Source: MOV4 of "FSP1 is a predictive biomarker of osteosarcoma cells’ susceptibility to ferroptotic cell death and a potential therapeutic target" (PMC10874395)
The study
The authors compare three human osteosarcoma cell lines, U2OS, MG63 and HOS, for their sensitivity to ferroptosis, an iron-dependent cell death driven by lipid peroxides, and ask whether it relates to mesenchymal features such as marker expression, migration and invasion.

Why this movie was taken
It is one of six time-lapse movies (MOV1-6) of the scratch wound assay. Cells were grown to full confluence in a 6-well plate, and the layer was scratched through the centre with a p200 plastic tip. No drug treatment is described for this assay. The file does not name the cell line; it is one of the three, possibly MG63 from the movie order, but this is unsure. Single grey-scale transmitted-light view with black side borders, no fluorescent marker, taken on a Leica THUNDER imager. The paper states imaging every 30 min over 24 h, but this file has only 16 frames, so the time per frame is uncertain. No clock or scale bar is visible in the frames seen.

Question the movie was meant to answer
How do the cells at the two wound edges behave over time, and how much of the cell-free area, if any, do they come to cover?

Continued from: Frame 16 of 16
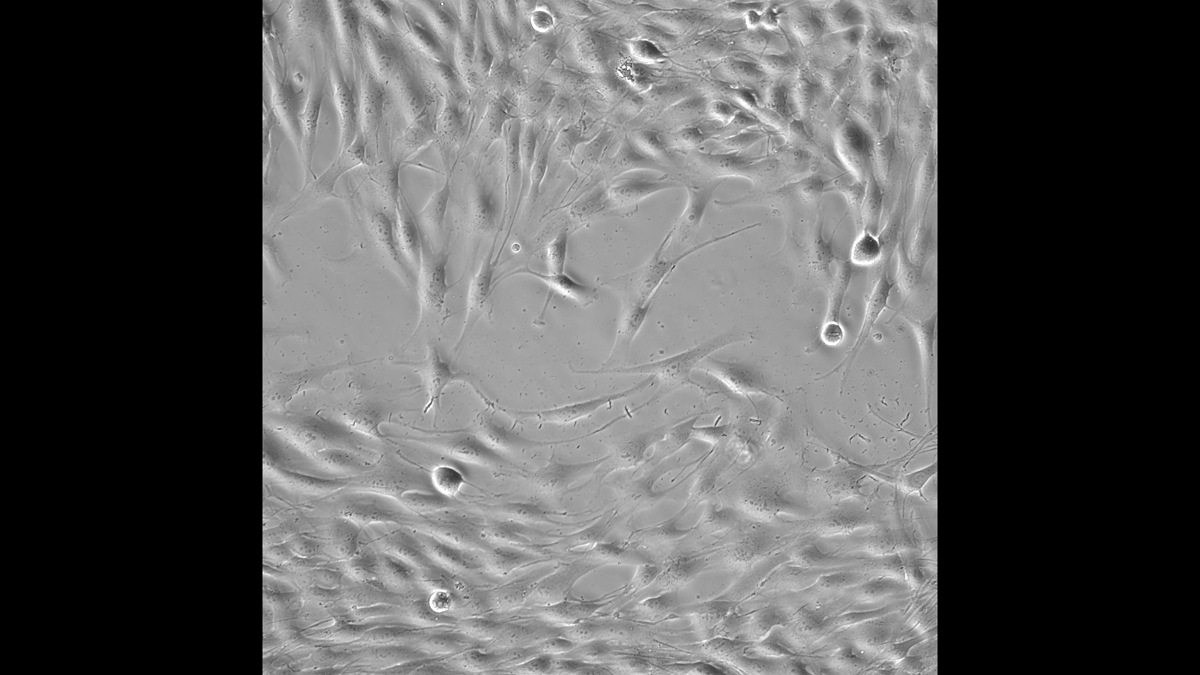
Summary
Scraping the layer left cells at each new edge with free substrate on one side, and they moved into the gap by what looks like mesenchymal migration: protruding, gripping the plastic and pulling their bodies forward. The time per frame is uncertain, so frame numbers serve as times. In frames 1–2 the compacted upper margin re-spread. By frame 4 cells on both sides had polarised outward, making the fronts uneven. Through frames 6–9 the upper cells lengthened into the gap, leaving concave arcs between them, while the lower sheet spread broad lamellae and its leader branched without gaining much ground. From frames 10–14 upper cell bodies moved into space already claimed by protrusions, and followers formed short chains. By frame 16 opposing processes touched or overlapped at one point, and perhaps a second. Some front cells rounded, and one apparently divided there. No molecule was labelled. Rac-driven actin probably powers the lamellae: fibroblasts lacking Rac make none and close wounds poorly (PMC3817791). Myosin may pull bodies forward, but inhibiting the Rho-kinase that activates it sped those fibroblasts, so its part here is less certain.

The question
Largely answered for this field. Both edges advance, but as loose, uneven groups of elongated cells; individual cells retract, turn sideways or round up before some resume. About a third of the initially bare area is covered by frame 9, half between frames 11 and 12, and roughly three quarters by frame 16, with thin lamellae making these values good to several per cent. Wide bare areas remain, and opposing processes meet only locally. The upper front advanced by about 40% of the initial gap width on average, the lower by about 30%. Frame 1 shows the starting gap, frames 4 and 9 the uneven advance, frame 12 the chains and frame 16 the partial closure. The movie cannot give a rate in real units, separate migration from proliferation, or rank cell lines, because timing, scale and identity are uncertain and only one field is shown.

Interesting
The two edges behave differently. Many upper cells point into the gap and form chains; many lower cells lie along it and spread lamellae. In MOV3, whose cells look alike, the roles are swapped: the upper cells lie along the edge and the lower ones point into the gap and lead. So which side is upper does not decide it; initial alignment may, though density or scrape injury could too. The difference is clear, the cause uncertain. Test: compare many edges, and patterned layers with controlled alignment, against barrier-insert gaps without injury.

Division probably feeds the front. A front cell became a compact pair, then two spread cells (frames 14–16). I am fairly confident of that division, but not of its share of closure. Test: track H2B-labelled nuclei, with and without a proliferation block.

Cells appear to handle the residue left by the scratch. The lower leader stayed joined to an unmoved rod from about frame 9 to frame 16, while two rods under its spreading neighbours were displaced, one by about a tenth of the initial gap width toward the open space. Those cells probably dragged them, although another rod swung in bare plastic with no cell on it, so some simply hang loose. A rod may act as a foothold that delays one cell, but in MOV3 the rod-strewn edge led, so rods do not generally slow a front. Test: residue-free gaps, added rods, paxillin imaging and traction force microscopy.

